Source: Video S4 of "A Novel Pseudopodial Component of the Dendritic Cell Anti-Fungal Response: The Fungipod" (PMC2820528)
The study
The authors expose immature dendritic cells, grown from human blood monocytes, to zymosan (killed yeast particles about 5 µm across) or to yeasts. They study a tether-like protrusion between cell and particle, which they call the fungipod. They call its particle-side part "distal" and its cell-side part "proximal".

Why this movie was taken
It is part of the description of how fungipods behave over time, here at short time scale and close up. It is a single-panel, greyscale DIC movie with no fluorescent marker; bright and dark edges are optical relief, not stain. The caption says it shows the distal fungipod. Zymosan is the probable stimulus, but the caption does not name it, and no label marks the particle, the contact site or the cell body, so which end is which is not certain. The printed clock runs from 0.00 to 66.23 s, about 0.22 s per distinct frame (estimated); playback is 10x real time. White scale bar 10 µm.

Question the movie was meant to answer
Over about a minute, does anything move within or along the distal fungipod, and if so, in which direction and how fast?

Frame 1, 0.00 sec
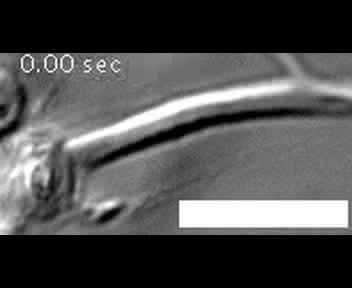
A human dendritic cell has a long, smooth protrusion, probably part of the tether joining it to a yeast particle. Dendritic cells recognise mannans and β-glucans in the yeast wall through lectin receptors such as the mannose receptor, DC-SIGN and dectin-1, and in phagocytes this signalling can reorganise cortical actin. Usually that builds a phagocytic cup; a fungipod instead keeps the particle at a distance on a membrane-covered stalk, probably supported by actin.

Here the shaft is already established: it runs more than 15 µm in a gentle curve, about 2 µm across, with smooth, nearly parallel borders. One end is blunt and abuts a granular mass with nested curved rims, and a ringed body lies beside it. Both resemble the zymosan particles in the study's other movies, where smooth, thick stalks lie next to such particles, so the mass is probably the particle contact under membrane, though no label confirms it. Toward the other end a much finer process joins the shaft, and beyond the junction its relief weakens and an inner edge appears, perhaps where thinner strands merge or separate.

The next minute tests whether this stalk is static or carries moving material. Actin assembly at the contact would drive features away from the particle; motor transport could go either way; a sliding membrane fold might look similar. A single frame shows no motion, so the junction and any bumps are the landmarks to follow.

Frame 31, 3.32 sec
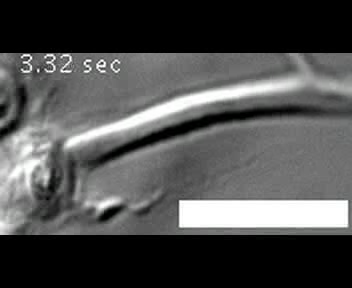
The shaft already appears to be moving lengthwise, away from the granular mass. The junction with the finer process advances gradually by about 0.5 µm in 3.3 s, roughly 0.15 µm/s, and the finer process shifts with it. The shallow bends nearer the mass shift the same way by a roughly similar amount, while the shaft's attachment to the mass barely moves. Zippering of two strands would move the junction but not the bends, so transport of the whole shaft fits better; uniform stretching would move the nearer bends less.

Length must therefore be supplied near the mass. Actin assembling there and pushing older filaments and their membrane outward could do this, which would suit a particle-side contact, but DIC shows neither actin nor the particle. Pulling from the other end, with membrane fed in, remains possible.

Beside the shaft, a faint membrane edge curls into a short fold over the later part of the interval, probably a small ruffle.

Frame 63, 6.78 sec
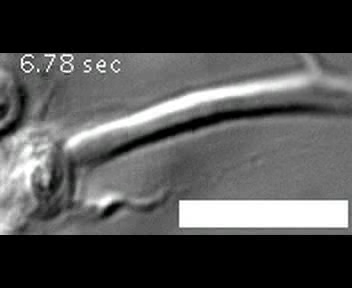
The shaft keeps moving outward from the granular mass at a steady pace, so the system is in sustained transport. The junction with the finer process advances another 0.6 µm or so in about 3.5 s, roughly 0.17 µm/s, close to the earlier rate, and the shallow bends travel with it.

The stretch next to the mass now shows where the added length enters. Its attachment stays put, while the sharply shadowed lower border retreats from the mass by about 0.5 µm, leaving a softer-edged segment behind it, and the upper border gains a new slight bulge. This favours insertion at the base over stretching along the shaft. Actin polymerising there, with membrane carried along, would fit: the speed is within the range of actin-driven flow in other cells. Membrane fed in under tension from the far end is still possible.

The neighbouring fold also lengthens slightly outward, while the thicker knot at its base barely moves, so it may be a separate ruffle.

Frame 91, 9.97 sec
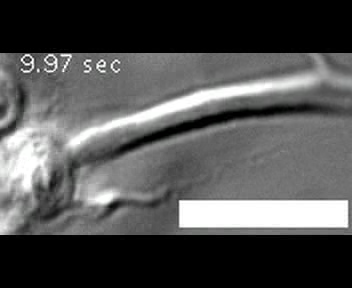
The shaft is still flowing away from the granular mass, with no pause or reversal. The junction with the finer process advances another 0.5 µm or so in 3.2 s, about 0.16 µm/s, and bends along the shaft move a similar distance. The shaft therefore still travels as a unit, probably because its core is mechanically linked along its length.

The base remains the likely site of supply. Its attachment hardly moves, yet the strongly shadowed lower border recedes again by about half a micrometre. The small bulge that arose beside the attachment has also begun to travel, so recently added length is joining the flow. The segment behind the heavy shadow may be freshly assembled actin and membrane not yet packed into the smooth shaft, though DIC cannot show this.

From about 8 s a broad, blurred brightness spreads in from beyond the mass and covers it, while the mass's own fine texture stays in place. This looks like an out-of-focus body drifting over the scene, so the brightening is not evidence of ruffling.

The neighbouring fold straightens as its knot loses relief, and a faint edge continues beyond its tip. This looks like a membrane ruffle unfolding rather than a second rigid stalk.

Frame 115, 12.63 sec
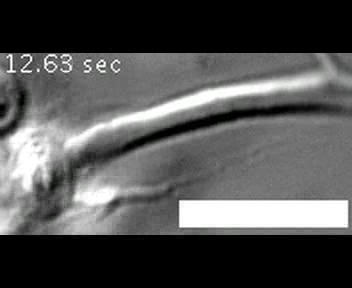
The shaft continues to flow outward as a unit. Bends along it and the junction with the finer process each advance about 0.4-0.5 µm in 2.7 s, roughly 0.15-0.19 µm/s, the same pace as before within measurement error.

The upper border now has a clear shoulder, and it is moving: from about 1.5 to 2 µm from an attachment that stays put. It is the bulge that arose beside the attachment a few seconds ago, so shaft supplied near the base is already carried along with the older part. Actin assembly there would fit, with pulling from the far end still possible.

The mass, the shaft's base and then the root of the neighbouring fold brighten one after another as a broad, blurred patch crosses them at roughly 2 µm/s, about ten times the shaft's speed. It is most simply an out-of-focus body, perhaps a loose particle, drifting past at another height. The shadow that flickers under the base and the apparent broadening of the fold's root accompany this passage, so they say little about the membrane there. Beneath it the fold's outer part goes on straightening, which is probably a real change of the ruffle.

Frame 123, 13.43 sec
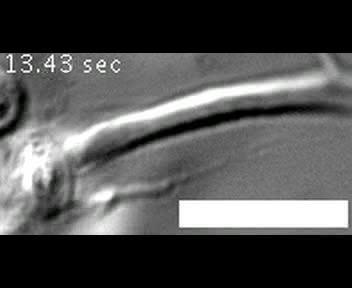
The shaft keeps flowing outward on pace. In 0.8 s its bends advance about 0.13-0.19 µm, close to what 0.17 µm/s predicts, so there is no pause even in this short interval.

The changes around the base are faster than anything the shaft does, but they belong to passing bodies. The first blurred patch slides off the fold's root and out over the cell-free area beyond it, where there is no membrane structure to ruffle, while a second one brightens the mass and the shaft's attachment. The upper border therefore looks thicker at the attachment and the fold's root looks smaller, without evidence that either has changed shape.

The curved rim beside the base, present since the start, shows again as the first patch leaves it. It has stayed in place, so the contact end is mechanically quiet while the shaft moves away from it. A short, thin edge shows beneath the shaft near the attachment; it may be a strand of membrane, but its visibility varies with the shading.

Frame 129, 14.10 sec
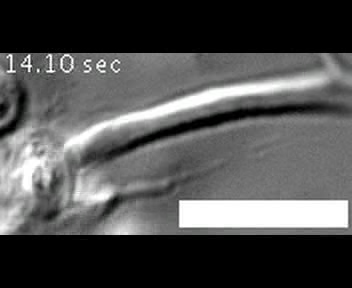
The shaft advances by only about 0.1 µm, as expected over 0.67 s at its earlier pace, so the outward flow continues unchanged.

Between the curved rim and the neighbouring fold's root the gap brightens over an area about 2 µm across, mostly within about 0.3 s. This is the second blurred patch moving on from the shaft's attachment over the rim and toward the fold, along much the same path as the first. A new membrane sheet could hardly assemble that fast, and an out-of-focus body drifting past explains the sequence better than a ruffle.

Under the passing shading, the lasting structures hold their places: the rim still runs down from the shaft's blunt base, perhaps as one continuous membrane border, and the fold's outer part stays put. A dark oblique edge below the fold's knot becomes sharper and may be a real crease in that membrane. The shaft's transport is neither tracked nor disturbed by any of this, so these seconds give no information on where length is added.

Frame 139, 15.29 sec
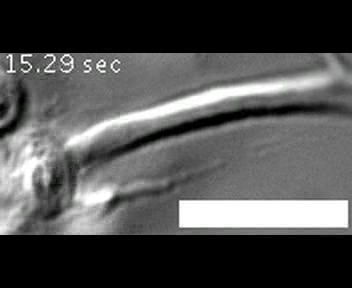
The shaft is still being carried outward. Its bends sit about 0.15-0.2 µm farther from the mass after 1.2 s, which matches the earlier pace and gives no sign of reversal.

The attachment does not move. The second blurred patch passes from the rim onto the fold's root and then toward the area beyond the fold. As it clears the rim, the band running down from the shaft's blunt base regains the strong relief it had at the start. That return means no material was added or lost there; the rim looks like a stable membrane border between the shaft's base and the mass, perhaps draped over the particle.

The fold's root remains bright and broad because the patch lies over it, while the fold's outer part stays put. None of this identifies where shaft length is supplied, but it separates a steady stalk and a fixed contact from shading that merely passes across them.

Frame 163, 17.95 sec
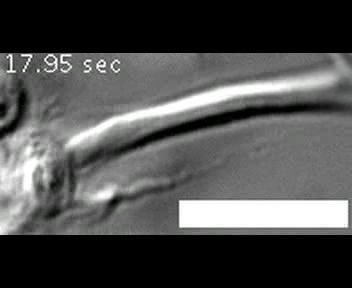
The shaft is clearly moving outward. The shoulder near the base and the bends beyond it each advance about 0.5-0.65 µm in 2.7 s, giving roughly 0.17-0.24 µm/s.

The shoulder is the most informative landmark. It moves from a little over 2 to about 3 µm from the attachment, which stays fixed, so the added length enters within the first few micrometres of shaft. Because it travels with the more distant bends, uniform stretching remains a poor fit. Actin assembly at the base, pushing a linked core and its membrane outward, is still the likeliest source, though pulling from the far end could also draw material in.

The rim beside the base persists as a narrow band, so it is probably a stable membrane border. The neighbouring fold's knot looks smaller within the first second as the second blurred patch moves off it, then holds. What is left after the passage is a compact knot and a straighter outer part than the curled fold of the first seconds, so the ruffle did unfold slowly, and only the bright flare at its root was borrowed from the passing body.

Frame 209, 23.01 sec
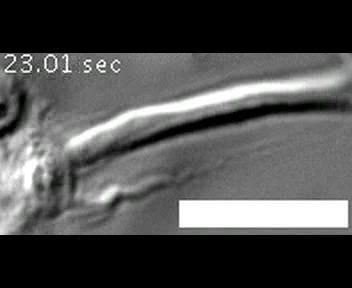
The shaft keeps flowing outward, so transport has persisted for 23 seconds without a reversal. Over 5.1 s the shoulder travels about 1.0-1.2 µm and the bends farther out about 0.8-0.9 µm, or 0.16-0.23 µm/s. The shoulder changes shape slightly as it moves, so its small lead is too imprecise to establish stretching or acceleration. The junction also moves outward but is nearing the edge of the field, so it is now a poor landmark.

The shoulder now lies about 4 µm from an almost stationary attachment, and the shaft behind it remains thick. Material is therefore being supplied near the base rather than a fixed amount being thinned. The lower border beside the base changes little in relief, so new shaft seems to arrive at roughly its final width.

The neighbouring fold's knot becomes more compact and moves only about 0.2 µm, without following the shaft. This suggests that the ruffle is not mechanically coupled to the transported core.

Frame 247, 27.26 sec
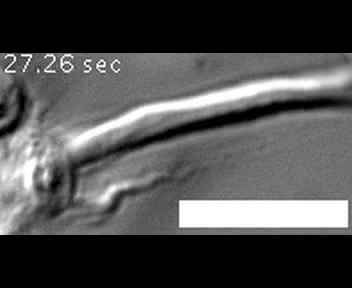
The shaft continues its outward flow, now sustained for 27 seconds. The shoulder and the bends farther out each travel about 0.8 µm in 4.25 s, roughly 0.18 µm/s, and the far, weaker-relief segment slides toward the field edge with them. The shoulder now lies about 5 µm from an attachment that has moved little, so new shaft length keeps appearing behind it.

That newer shaft may also be maturing. The lower border's shadow, which was soft close to the base, strengthens there modestly and gradually over the interval, making this edge sharper. Actin and membrane packing into a smooth, rounded stalk would fit, although a small change in height or focus could also strengthen the relief.

The neighbouring fold kinks more sharply near its root as its knot loses relief, without following the shaft. This supports independent, probably flexible membrane.

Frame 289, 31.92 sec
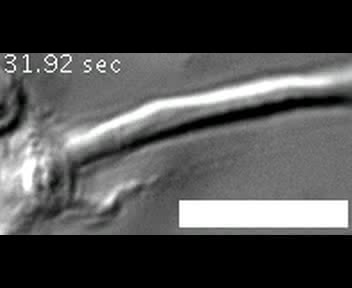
The shaft keeps flowing outward from the granular mass, now for 32 seconds without reversal. The shoulder and the main bend each advance roughly 0.8-1.0 µm in 4.7 s, about 0.2 µm/s, within the earlier range. The shoulder lies almost 6 µm from a nearly fixed attachment, so several micrometres of shaft have been added behind it. Steady actin assembly at the base remains a good explanation, but pulling from the far end is not excluded.

The newest shaft keeps its width but has not become uniformly like the older part: along the first few micrometres the lower border's shadow thins and softens, while the heavier shadow farther out moves away with the shaft. My earlier reading of progressive packing was therefore too strong; new material may reach the shaft with a varying cross-section or height.

The neighbouring fold's outer end fades and its kink opens, probably as slack membrane flattens or tilts; its root stays near the mass, uncoupled from the flow.

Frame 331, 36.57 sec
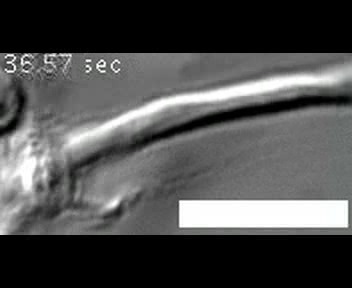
The shaft is still flowing outward from the mass at 36 seconds and at its usual pace. Features of the lower border advance about 0.8 µm in 4.65 s, roughly 0.17 µm/s. The shoulder moves the same way by a less certain amount, because it is becoming rounder and harder to locate. It now lies about 6.5 µm from an attachment that stays put, so supply near the base continues.

The newest few micrometres increasingly differ from the older shaft. Their lower border changes from nearly straight to gently stepped, and the surface above it becomes slightly mottled, while the heavy shadow begins farther out. This strengthens the idea that material enters with a varying cross-section, probably from uneven actin and membrane addition at the base, though a slight tilt or height change could look similar.

The neighbouring fold loses its outer part gradually, leaving a compact knob near the mass. This suggests that the ruffle is flattening or retracting; it is not being carried out with the shaft.

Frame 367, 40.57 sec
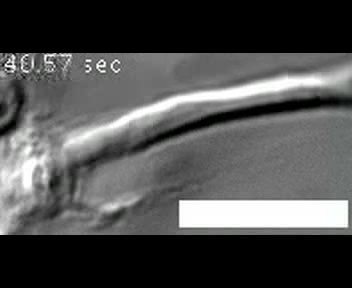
The shaft keeps flowing outward at about 0.2 µm/s. The rounded shoulder and the bends around it advance roughly 0.7-0.9 µm in 4 s, and the shoulder reaches about 7 µm from a nearly fixed attachment.

A fresh landmark appears in the newest shaft. A shallow dip in the upper border, about 2 µm from the attachment, deepens during the first two seconds and travels outward to about 3 µm, at roughly 0.2-0.3 µm/s. Because it moves at about the shoulder's speed, recently added shaft already appears to be carried with the older part. Uneven actin and membrane addition near the base probably leaves such irregularities. The lower border's step, at the inner end of the heavy shadow, sharpens and also moves outward by about 0.8 µm, so it too behaves as part of the shaft, probably marking a real change in cross-section.

The neighbouring fold lengthens again and regains a faint outer edge. Its earlier loss was therefore temporary, more likely flexing than lasting retraction.

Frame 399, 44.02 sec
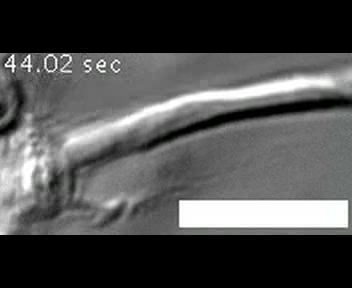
The shaft keeps flowing outward as a linked unit, at about 0.16-0.22 µm/s and still without reversal. The shoulder region and the far transition to weaker relief advance roughly 0.5-0.6 and 0.75 µm in 3.45 s, although they lie about 8 µm apart. The difference is close to what I can measure, so large stretching between them is unlikely. The shoulder is now about 7.5 µm from a nearly fixed attachment, so supply near the base has kept pace.

The step in the lower border, at the inner end of its heavy shadow, moves out by about 0.5 µm, and the mottled surface above it moves the same way. Behind it, the lower border is straighter but its relief stays soft. Uneven actin and membrane addition at the base would fit, but DIC cannot separate pushing there from pulling at the far end.

The neighbouring fold creases into two oblique ridges while staying near the mass, so its membrane keeps buckling locally, independent of the flow.

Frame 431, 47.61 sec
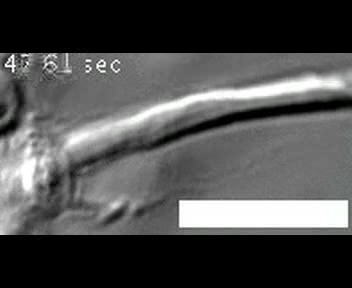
The shaft is still flowing outward as a linked unit, at about 0.18 µm/s and without reversal at nearly 48 seconds. The far transition to weaker relief advances steadily by about 0.7 µm in 3.6 s, and the bends around the rounded shoulder by about 0.65 µm, bringing the shoulder to about 8 µm from a fixed attachment. Supply near the base therefore keeps pace, as continued actin assembly there would predict, though pulling from the far end is still possible.

Near the far transition, the upper border develops a small bulge and notch that sharpen over the second half of the interval while moving outward. This suggests the shaft is not one uniform rod: strands or membrane folds may be separating or shifting slightly as they are carried along, although a small tilt could also reveal such a join.

At the base, the newest shaft keeps its soft, uneven lower border. The neighbouring fold's ridges separate slightly and its root becomes more compact, still without following the flow.

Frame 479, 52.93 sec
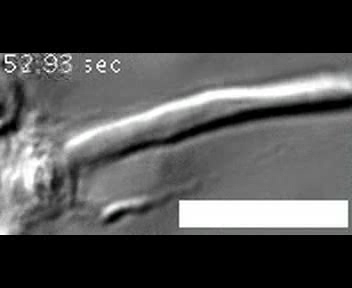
The shaft keeps flowing outward from the granular mass, with no reversal at nearly 53 seconds. The lower-border step travels about 1.2 µm in 5.3 s, roughly 0.2 µm/s, to about 6 µm from an attachment that barely moves. The rounded shoulder also advances, by a less certain 0.6-0.9 µm. The step keeps its form as it travels, so it is probably a real irregularity laid down near the base and carried in a linked core.

Behind it, the newest shaft becomes more regular: its upper border straightens and sharpens, and its lower shadow gradually becomes smoother and more continuous. Actin and membrane may be packing into a rounder stalk, or supply may have become more even, but similar changes reversed earlier and a height or focus shift could contribute.

The neighbouring fold's two ridges join into one continuous crest, its link to the mass fades, and a faint outer edge reappears while its root hardly moves. This fits flexible membrane unfolding, still independent of the flow.

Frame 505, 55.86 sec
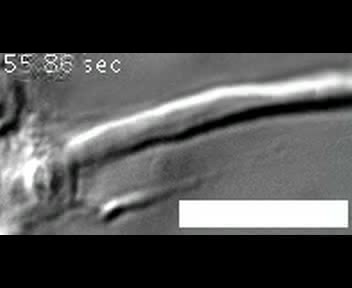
The shaft keeps flowing outward as a linked unit, without reversal at nearly 56 seconds. The step in its lower border, the rounded shoulder and the narrowing of the upper border beyond it each advance about 0.6 µm in 2.9 s, roughly 0.2 µm/s. A faint speck on the background beside the shaft stays in place, as does the attachment, so drift of the whole preparation is a poor explanation.

Because the step travels with the shoulder several micrometres ahead of it, the core is probably cross-linked enough to carry its irregularities. Actin added at the base would explain this, with pulling from the far end still possible. The newest upper border gains a slight bend about 2 µm from the attachment, and the shadow below it thins, so the more even supply I suggested last time looks doubtful.

The neighbouring fold straightens while its root stays put, and the rim below the base darkens slightly, probably membrane flexing independently of the flow.

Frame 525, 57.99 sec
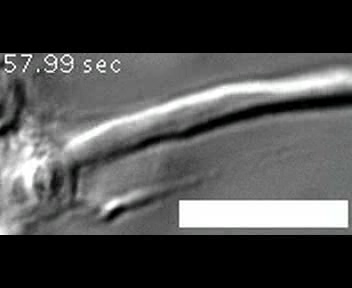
The shaft keeps flowing outward as a linked unit at 58 seconds. The step in its lower border and the rounded shoulder each advance about 0.4-0.5 µm in 2.1 s, roughly 0.2 µm/s, and the narrowing beyond the shoulder moves the same way, while the attachment stays put.

The slight bend that had just appeared in the newest upper border now travels too, from a little over 2 µm to nearly 3 µm from the attachment. It is probably part of the shaft and not a passing tilt, so even recently supplied material is already coupled to the older core. This again places the supply within the first couple of micrometres; actin assembly there fits, though pulling from the far end could do the same.

The neighbouring fold and the rim hardly change. The background speck I used as a fixed reference loses its rounded outline and becomes faint streaks, so the attachment and fold root are better evidence against drift.

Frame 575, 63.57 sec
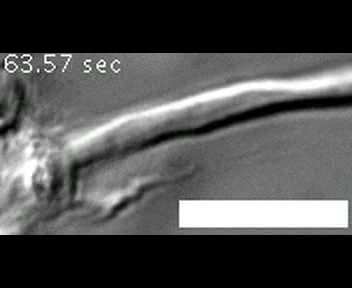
The shaft is still flowing outward as a linked unit at nearly 64 seconds. The lower-border step and the recent bend in the upper border each advance about 1 µm in 5.6 s, and the narrowing farther out about 1.2 µm, giving roughly 0.17-0.23 µm/s. The attachment hardly moves. The bend now lies about 3.5 µm from it and has kept its shape since it appeared, which strengthens the case that new shaft is supplied near the base and quickly coupled to the older core. Actin assembly there remains the likeliest source, with pulling from the far end still possible.

Behind the bend, the lower border's shadow becomes patchier and the surface above it stays mottled, so supply is probably still uneven.

The neighbouring fold buckles progressively after about 60 s: its compact knot spreads into a stepped, wavy crest. The new kink sharpens almost in place while the shaft travels past, so this is local membrane bending, uncoupled from the flow.

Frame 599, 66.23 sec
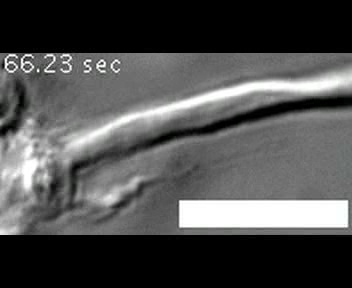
The shaft is still flowing outward as a linked unit when the movie ends at 66 seconds. Bends in both borders advance about 0.4-0.5 µm in 2.7 s, roughly 0.15-0.18 µm/s, while the attachment stays put. Added over the whole movie, about 11-12 µm of shaft has left the base, without a visible reversal.

Continuous actin assembly near the base, feeding a cross-linked core, remains the likeliest engine. The pace, about 10 µm/min, is faster than lamellipodial flow in spreading fibroblast and melanoma cells, 0.5-7 µm/min (PMC2535565), and than the roughly 0.1 µm/s typical at the edge of a T-cell synapse (PMC4956410). It is close to the 7-9 µm/min of Listeria driven by actin comet tails (PMC5893873), so actin growth could sustain it, but speed alone does not prove the mechanism. If the mass is the particle contact, as its nested rims and the "distal" label suggest, material is moving from the particle toward the cell; the movie does not exclude pulling.

The neighbouring fold's shadow softens at its root while its stepped crest stays nearly in place, so its membrane is still flexing independently.

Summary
A human dendritic cell maintains a fungipod, a stalk about 2 µm wide, probably actin-supported and membrane-covered. Lectin receptors binding the yeast wall could trigger it, but this movie shows no receptor or actin; the study's fixed actin staining (Video S3) shows strong F-actin in distal fungipods.

The stalk is established at 0 s, and its material streams away from the granular mass throughout. The side-process junction moves about 2 µm by 13.43 s. A shoulder that arises beside the attachment at about 4 s travels to a little over 2 µm from it at 15.29 s, 5 µm at 27.26 s, 8 µm at 47.61 s and nearly 12 µm at 66.23 s. The attachment barely moves and stalk width changes little, so length is supplied near the base. Bends travel from the first seconds; from about 32 s the newest stalk is less regular, and its dips and steps are carried outward too, as in a cross-linked core. Actin assembly at the base is my leading guess; pulling from the far end remains possible. A neighbouring membrane fold flexes without joining the flow. Between about 8 and 18 s two blurred, out-of-focus bodies cross the base at roughly 1.5-2 µm/s; the shading they cause is not membrane activity.

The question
Yes: the stalk and its features move steadily outward from the mass. The shoulder covers about 9.5 µm between 15.29 and 66.23 s, averaging 0.19 µm/s, and bends along the whole stalk average 0.17-0.18 µm/s. Short intervals mostly gave about 0.15-0.22 µm/s, with no convincing acceleration. About 11-12 µm therefore leaves the base in 66 s, with no visible reversal. The clearest frames are 0.00 and 13.43 s (junction), 27.26, 47.61 and 66.23 s (shoulder), and 47.61 and 66.23 s (lower-border step, about 3.3 µm).

Movement and speed are clear; biological direction is probable. The blunt end meets a mass with nested rims like the zymosan particles in the study's other movies, so flow most likely runs from particle to cell. In the chitin movie (Video S7), features likewise leave a blunt, probably particle-side end toward a round, probably cell-side body, at about 0.15 µm/s. The engine is not shown.

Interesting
1. Bends and steps keep their spacing and roughly their shape, so the stalk may record uneven supply at its base. Transport is nearly certain; the cause is a guess. Photobleaching labelled actin and membrane separately would show whether both flow and where new actin enters. Arp2/3 or formin inhibitors would test the source.

2. About 11-12 µm leaves the base, yet the visible stalk does not bow strongly. The far end may take up, disassemble, kink or pull on material, or the cell body may be moving away. In the chitin movie the protrusion kinks farther along while its blunt end stays smooth, so buckling outside this field is plausible. Wide-field imaging of both ends would locate it; after laser cutting, continued flow on the base side would favour pushing.

3. The side process travels with the stalk, whereas the fold near the base does not. The process is probably anchored to the moving core or membrane, and the fold to stationary membrane or cortex. The difference is clear; the anchoring is uncertain. Membrane and actin labels with electron microscopy could test it.

